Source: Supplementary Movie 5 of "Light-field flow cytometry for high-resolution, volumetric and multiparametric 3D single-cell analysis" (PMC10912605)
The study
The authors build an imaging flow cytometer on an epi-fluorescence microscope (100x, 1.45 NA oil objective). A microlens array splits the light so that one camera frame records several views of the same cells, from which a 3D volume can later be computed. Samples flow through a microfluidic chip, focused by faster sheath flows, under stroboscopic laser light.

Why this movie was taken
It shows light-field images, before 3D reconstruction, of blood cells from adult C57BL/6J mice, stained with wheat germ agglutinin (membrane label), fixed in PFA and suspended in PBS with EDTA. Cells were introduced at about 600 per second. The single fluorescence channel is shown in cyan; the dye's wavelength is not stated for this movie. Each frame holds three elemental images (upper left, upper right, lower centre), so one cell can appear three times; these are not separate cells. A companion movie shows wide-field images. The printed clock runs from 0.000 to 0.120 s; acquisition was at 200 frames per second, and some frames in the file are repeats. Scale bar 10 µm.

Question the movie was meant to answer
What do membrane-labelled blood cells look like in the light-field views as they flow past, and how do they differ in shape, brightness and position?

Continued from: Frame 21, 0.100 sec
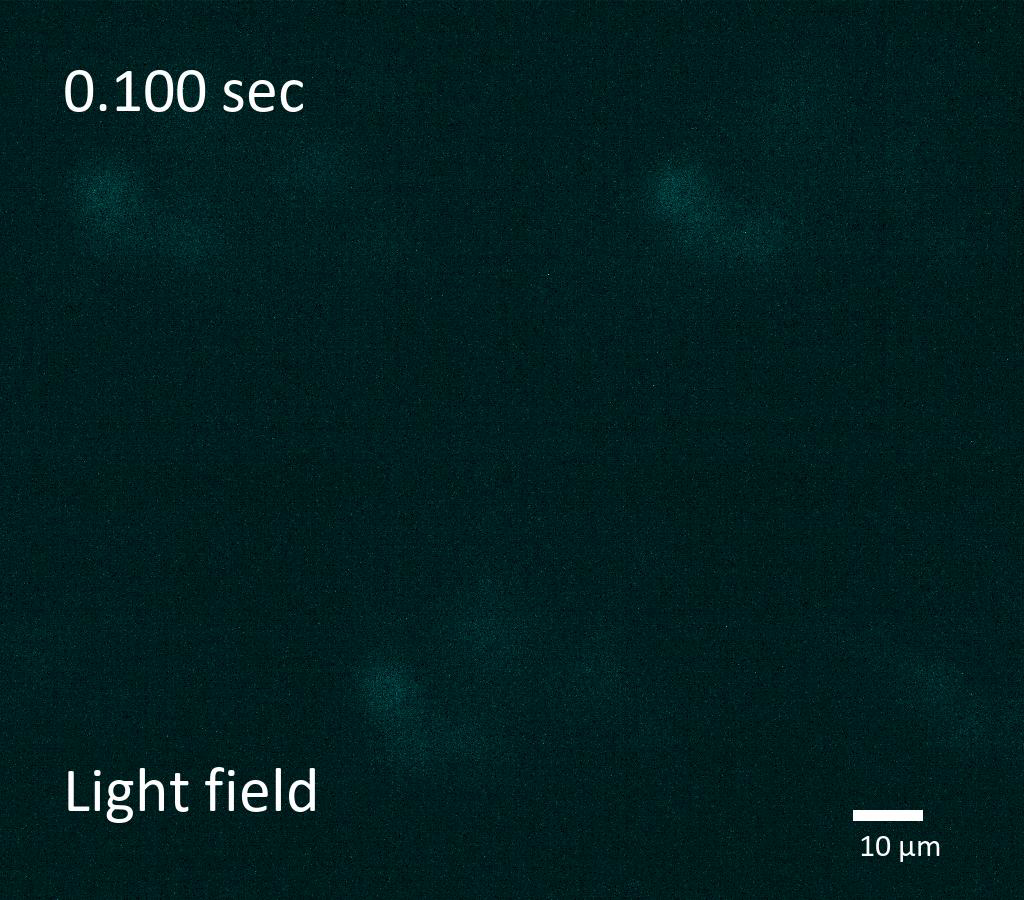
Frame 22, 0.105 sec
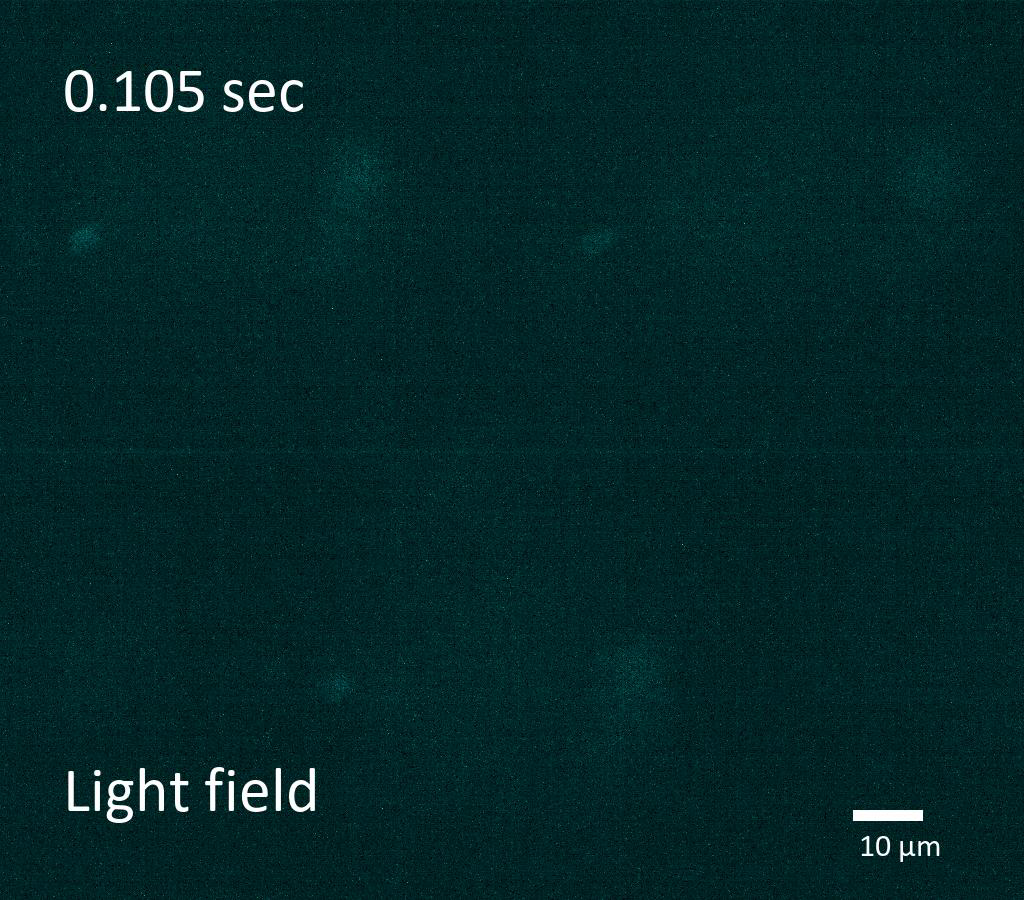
The flow has carried the brightest cell of 0.100 s about 36 µm to the downstream side, where it remains as a dim glow about 9-10 µm across with nearly the same view spacing. A new and unusually small fixed cell has entered upstream. It measures about 4.5 by 3 µm from the upper left, roughly 5.5 by 3 µm from the upper right and only about 4 µm across from below. An intact disc 5.5-6 µm across should keep its full diameter as its long axis from any angle, so a tilted erythrocyte fits poorly, unless its edges are lost in the weak light here. A large platelet, small platelet clump or cell fragment is plausible. Its signal is substantial for so poorly lit a position, so it need not be sparsely labelled.

Haze beside the glow may be another cell of the 0.100 s group.

The background rises although cells are present, which fits display rescaling in dim frames.

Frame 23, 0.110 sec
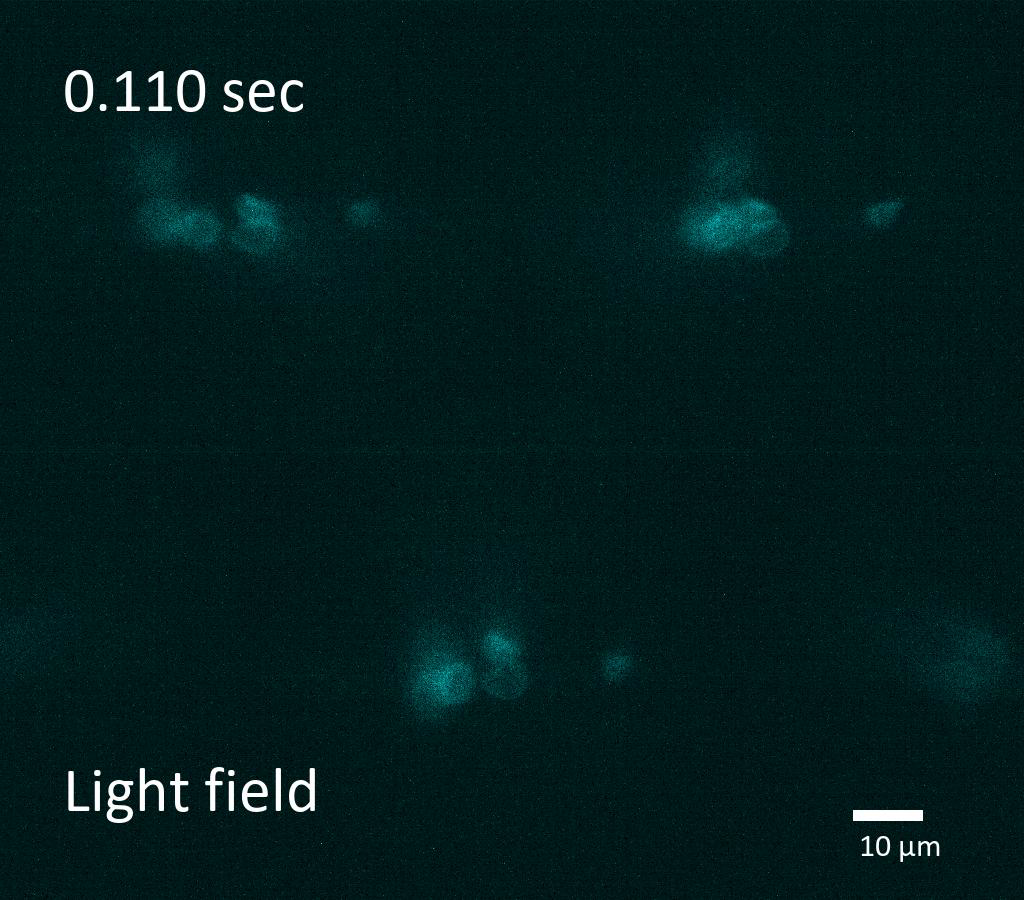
The flow has brought in a crowded cluster of at least six fixed cells. Two show a WGA rim around a darker interior, and one of these, about 6 µm across, fits an erythrocyte with label confined to its membrane. A brighter, irregular cell adjoins it from all three viewpoints, with only slightly different view spacing. True contact, perhaps through lectin crosslinking, is plausible, and the bright partner could be a tilted erythrocyte or a platelet clump.

A larger, bright defocused cell overlaps the other rimmed cell from below and merges with the adjoining pair only from the upper right. Its wider view spacing shows this merging is parallax between depths, not one aggregate. The faint glows beside the lower view are probably partial extra views.

The small cell of 0.105 s is still present, carried about 40 µm downstream as expected from the flow, with nearly the same depth and the same outlines. In stronger light it still measures only about 4.5 by 3.5 µm from two viewpoints, so its small size was not caused by lost edges. A large platelet, a small platelet clump or a cell fragment remains the best reading.

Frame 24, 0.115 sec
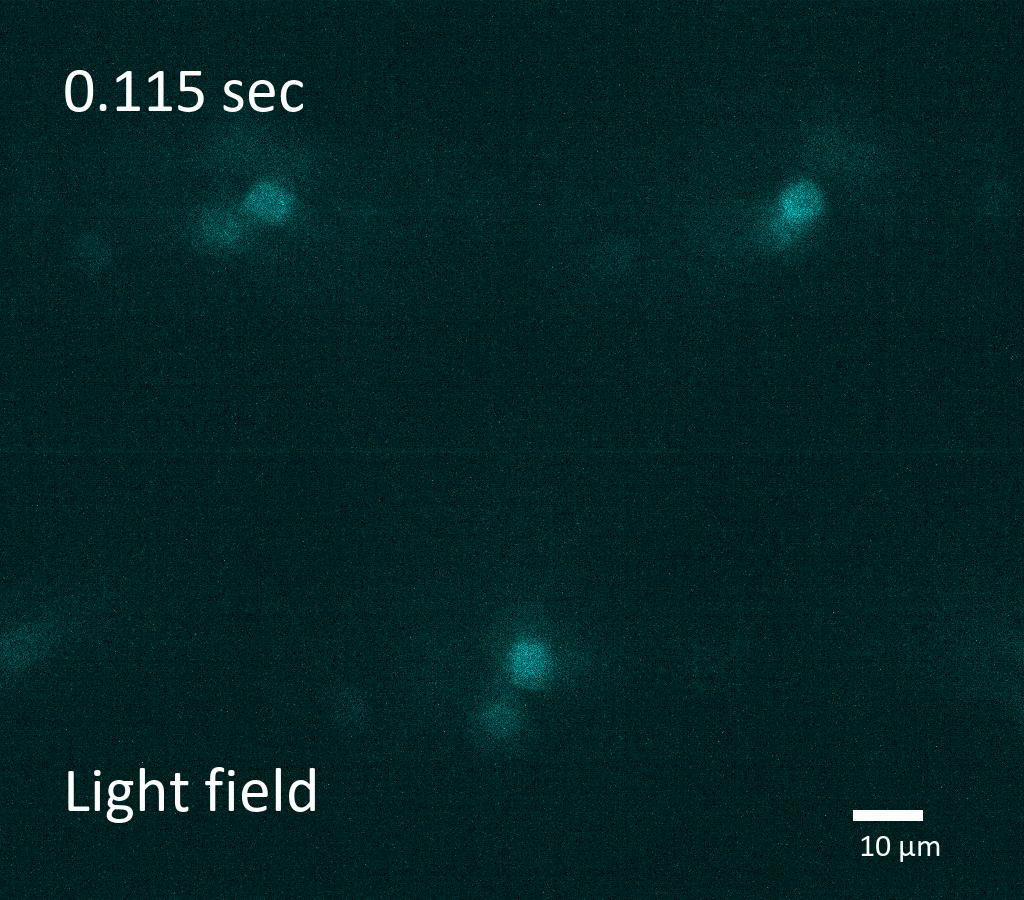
The flow has replaced the crowded cluster with one strongly labelled fixed cell and several weaker ones. The bright cell is about 6-7 µm across, nearly round from below and only as oval in the upper views as oblique viewing would make it, with WGA signal filling its outline. A small lymphocyte or a heavily labelled erythrocyte would fit, and its outline does not separate them.

A dimmer, blurred neighbour overlaps it from the upper right viewpoint yet is centred about 8-9 µm away in the lower view and slightly less far in the upper left. Its wider view spacing places it farther from focus, so this looks like parallax rather than crosslinking. A broad haze also shifts relative to the bright cell and apparently merges with its halo in the lower view, probably from a cell deeper still.

A faint cell upstream has almost the same view spacing as the bright one, so the two share a depth near focus. It has only just entered the lit zone, and allowing for the weak light there its signal is more than half the bright cell's. Its faintness therefore does not show sparse lectin. It lies upstream of where the small 0.110 s cell was, so it is a new arrival rather than that cell carried on.

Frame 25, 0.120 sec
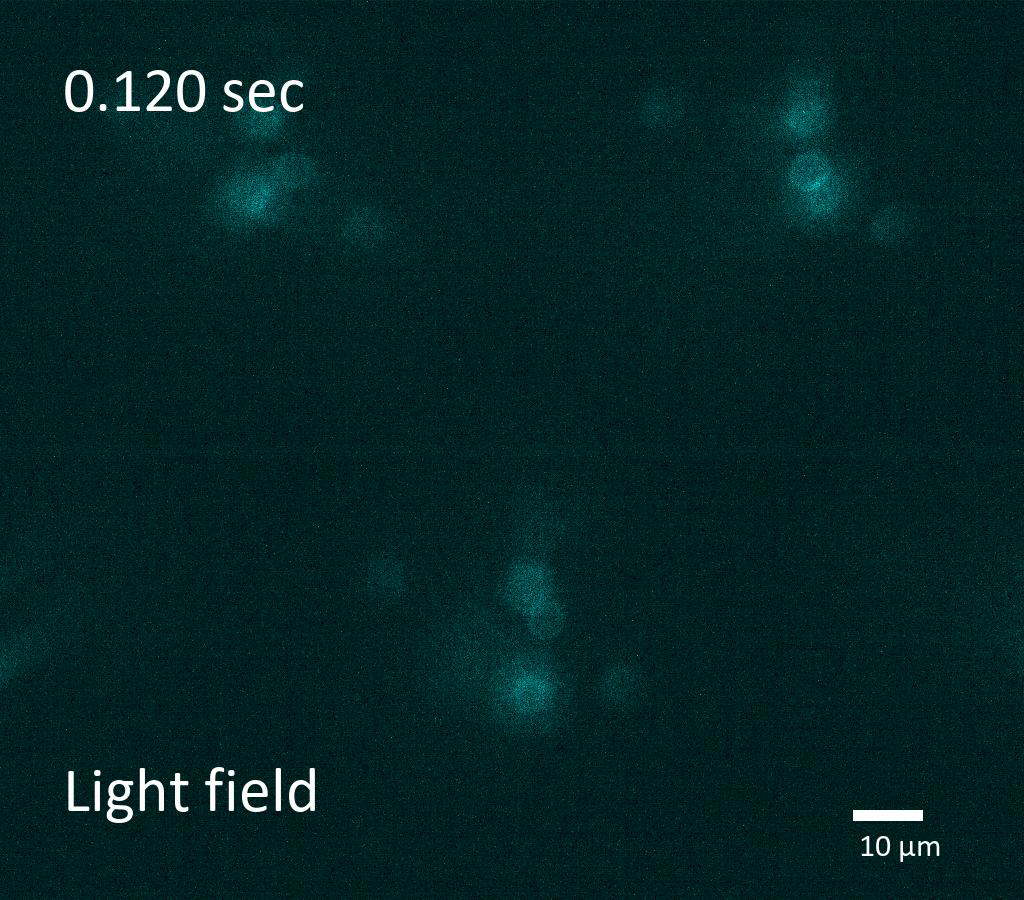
The flow has brought in at least five fixed cells and carried the bright, filled cell of 0.115 s out of view. One, about 5.5-6 µm across, shows a WGA rim around a paler interior, best explained as an erythrocyte with label confined to its membrane. It overlaps a large haloed cell from the upper right viewpoint but a different blurred cell from below, so parallax between depths, not lectin crosslinking, explains the apparent contacts. The bright streak in the upper right view lies where rim and halo overlap, so it is probably summed signal rather than a sugar-rich patch.

The rimmed cell's views are spaced most narrowly, near earlier in-focus cells, and the haloed cell's most widely. That haloed cell stays bright despite defocus, suggesting more lectin-bound membrane, as in a leukocyte, though overlapping cells are possible. A dim cell downstream is the faint one of 0.115 s, carried about 39 µm at unchanged depth and slightly brighter. It now lies past mid-field in weak light, and allowing for this its signal matches the rimmed cell's. It is therefore probably an ordinarily labelled erythrocyte-sized cell rather than a sparsely labelled one.

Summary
The system is fixed mouse blood: mostly erythrocyte-sized cells, probably with some leukocytes and platelets, labelled where WGA binds sialic acid and N-acetylglucosamine. PFA has fixed the cells, so changes between frames reflect delivery, orientation, depth and lighting, not living behaviour. Cells flowed one way at about 38 µm per frame (7.6 mm/s), at several depths. Most were replaced every 5 ms, but several were recorded twice, entering at one edge and leaving near the other (for example 0.015-0.020, 0.105-0.110 and 0.115-0.120 s).

Recorded cells ranged from one clear cell (0.015 s) to about six (0.030, 0.110 s). Blank exposures came at 0.000, 0.040-0.050 and 0.085-0.095 s, and again in threes later, as the clock runs on to 0.205 s. Cells due in view were missing in the blanks, so these are probably unlit exposures, not empty flow. Near-focus cells were mostly 5.5-7 µm across. Some showed a membrane rim around a paler interior (0.035, 0.075, 0.080, 0.110, 0.120 s), as expected for an erythrocyte with label confined to its surface. Others were brighter and filled (0.080, 0.115 s), or defocused into broad glows (0.060 s).

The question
The movie answers this partly. Membrane-labelled cells appear as round or oval outlines, sometimes rimmed, repeated in three views. Most cells are stretched similarly within a given view, by about 10-30%, so ovals alone do not show tilt; one cell is narrower than its neighbour from two angles and nearly round from the third (0.035 s), where a tilted disc probably contributes. Brightness depends strongly on position: tracked cells changed up to tenfold or more between frames, as expected if light is concentrated in a zone about 27 µm wide along the flow. Allowing for this, cells near the same depth still differ about two- to sixfold (0.080 s). Position differs in depth as well as sideways, because cells that overlap in one view separate in another (0.030, 0.120 s). No biconcave dimple is convincingly resolved, cell types lack a lineage marker, and absolute depth, volume and full 3D shape need reconstruction.

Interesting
Similar-sized cells at nearly matched depths carry different WGA signal even after allowing for lighting (0.075, 0.080 s). The bright ones could be small lymphocytes, reticulocytes, heavily sialylated erythrocytes or leaky fixed cells. I am fairly sure of the contrast, not its cause. CD45, TER119, CD71 and DNA staining, with sialidase treatment and a viability dye applied before fixation, could separate these. Several faint cells at the edges were not sparsely labelled, only poorly lit.

One cell has a 1-2 µm WGA spot that shifts between views (0.065 s). A small cell about 4.5 by 3.5 µm keeps its size across two frames (0.105-0.110 s). They could be an attached platelet and a large platelet or fragment, but confidence in identity is low. CD41 staining with 3D reconstruction would test this.

The blanks recur in threes about every 47 ms, here and in the companion wide-field movie, with a faint unshifted copy of the previous image in the first. This points to missed illumination with residual camera signal, though flow pulsing is not fully excluded; it is not evidence that cells cluster. Logging laser pulses, or imaging beads in the same run, would settle it. Some neighbours seem to touch from all viewpoints (0.110 s), so lectin crosslinking may occur; confidence is low, and a monovalent label or competing sugar would test it.

